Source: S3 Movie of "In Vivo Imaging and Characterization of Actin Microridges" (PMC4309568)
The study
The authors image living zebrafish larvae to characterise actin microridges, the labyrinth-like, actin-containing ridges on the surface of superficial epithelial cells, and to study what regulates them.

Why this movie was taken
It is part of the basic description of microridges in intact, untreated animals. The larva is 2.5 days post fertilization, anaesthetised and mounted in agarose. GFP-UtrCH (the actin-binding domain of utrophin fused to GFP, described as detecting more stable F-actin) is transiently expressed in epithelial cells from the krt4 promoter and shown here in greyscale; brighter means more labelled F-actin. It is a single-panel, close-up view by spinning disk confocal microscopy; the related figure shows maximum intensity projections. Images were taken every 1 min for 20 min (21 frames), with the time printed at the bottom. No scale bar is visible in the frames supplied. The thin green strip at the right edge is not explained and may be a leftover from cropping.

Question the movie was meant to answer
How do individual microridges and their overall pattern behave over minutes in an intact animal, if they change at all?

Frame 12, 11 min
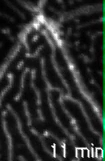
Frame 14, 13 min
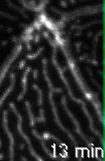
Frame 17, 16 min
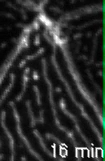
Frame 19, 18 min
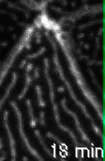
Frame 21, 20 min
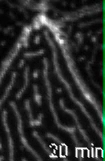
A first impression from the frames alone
Ridge-border contact is followed about a minute later by an F-actin focus in the border, twice at nearly the same place. Seen: the ridge makes a thin contact with the border at 12 min, and a compact bright border focus lies almost at the same place at 13 and 14 min. The same ridge touches there again at 19 min, and a border focus appears there at 20 min. The earlier notes recorded contacts and foci separately and did not link them. Inference: a touching ridge may deliver or trigger F-actin assembly at the junctional cortex, or a local cortical pulse may pull the ridge in and then condense. Either would make the border an active partner in ridge remodelling. Two events in one cell could be chance, and border foci also occur elsewhere without an obvious contact.

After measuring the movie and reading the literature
Ridge contact and border actin spots: link unproven
On one zebrafish skin cell, an actin ridge twice came close to the cell border and the border brightened there a minute later, but 6 of 8 border bright spots had no such approach before them, so coincidence cannot be ruled out.

Whether ridge contact causes or predicts border actin spots cannot be settled here: there are two events in one cell, and the needed 3D, faster and many-cell data do not exist in this paper.

The observation itself holds. One microridge forms a thin bridge towards the right border at 12 and 19 min, and compact F-actin spots appear in the border at nearly the same place at 13-14 and 20 min. Border intensity rises from 146 to 240 and from 143 to 212, against a median of 115. No frame jump, duplication or bleaching step explains it.

The link is weak and depends on how contacts are counted. Of 8 border spots, 2 had a bridge in the frame before and 6 did not; at one site the spot came before the bridge. Of 7 frames with a strong bridge, 2 were followed by a spot (0.6 expected, p=0.15), and the same ridge came close to the same place in frames 7, 8, 10 and 11 without one. Yet those frames belong to one long approach. Counted as episodes, 2 of 3 strong approaches were followed by a spot, p=0.07, or 0.04 for a new onset; time shifts alone give 0.14 and 0.10. The strictest threshold gives 2 of 4, onset p=0.016 (0.048 by time), and looser ones 2 of 5, not significant. These tests were made after seeing the events.

In S5, filmed every 15 s beside a wound, 1 of 9 contacts was followed by a border rise, and there was no correlation at 60 s. Adding artificial spots showed that a strong response to every contact would have been found (9 of 9), but a weak one would be missed (2 of 9). Gap and border brighten together at zero lag (r=0.15), which could be a shared cortical pulse or only optical blur.

Fig. 2C shows this movie at two-minute intervals and marks only ridge bending, breaking and connecting. The nearest paper opened, PMC10238495, describes transient bright actin clusters within microridges linked to subsequent local rearrangement. Border spots of this sort may be a junctional version of these clusters, which is inference; what is left as new is a two-event sequence.

Coincidence is the likeliest reading (about 65%). A real association, by contact or by a shared pulse, stays possible (about 25%). Mechanism is untested, and because the images are maximum projections even physical contact is not shown.

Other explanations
1. Shared local cortical pulse that draws ridge and border together and condenses F-actin (about 0.17). For: zero-lag correlation in S5, 0.149, outside the spatial null (-0.067 to 0.072), and 0.173 in S3. Against: blur of a bright border into the gap gives the same; no myosin marker in this movie; the paper finds no pMLC in microridges and no blebbistatin effect on ridge length. Untested.
2. Contact triggers or delivers F-actin to the junction (about 0.08). For: order and place in 2 events; episode test above. Against: 6 of 8 foci without prior contact, one reversed order, contacts at the same site in frames 7-11 without a focus, S5 negative. Untested causally.
3. Optical or projection artefact making the 'contact' or its timing (about 0.10). For: maximum projections of 0.4 um z-steps, so the bridge has no known depth. Against: thin bridges are visible in raw pixels.

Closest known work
Nearest: PMC10238495 (opened in part). Same: GFP-UtrCH, zebrafish periderm around 48 hpf, transient high-intensity actin clusters whose locations coincide with significant pattern flows in the next interval. Different: clusters within microridges, not the cell border, and not after border contact. Left as new: only the two-event border sequence.
PMC6704121 (opened in part): Arp2/3-dependent F-actin puncta precede ridges and boundary ridges are described; no contact-linked foci in the passages read.
PMC7535935 (opened in part): keratin and plakins in ridges; nothing on this in the passages read.
Searches in checks returned no title or opening describing the sequence; the search covers titles and abstracts only.

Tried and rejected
Tests needed: many independent contacts with pre-set thresholds, 5-10 s sampling, 3D, and myosin or perturbation. None can be run on these data.
S5 as a substitute: 1 of 9 contacts followed by a border residual >45 after 30-90 s, 0 of 9 before, random windows 3.7%; at >30, 2 of 9 after and 2 of 9 before. Positive control by adding artificial foci 60 s after contacts: 9 of 9 recovered at +80 grey levels if every contact responds, 2 of 9 at +40, and 5 of 9 at +80 when roughly a third are set to respond. So S5 argues against a strong response to every contact, not against weak or occasional ones; it is also a wounded tissue.
My first frame-level count alone understated the association, because adjacent frames of one approach were counted as separate failures; the episode test corrects this, and I withdraw the label 'not real'.
The left border in S3 was not measured, because ridges run into it.

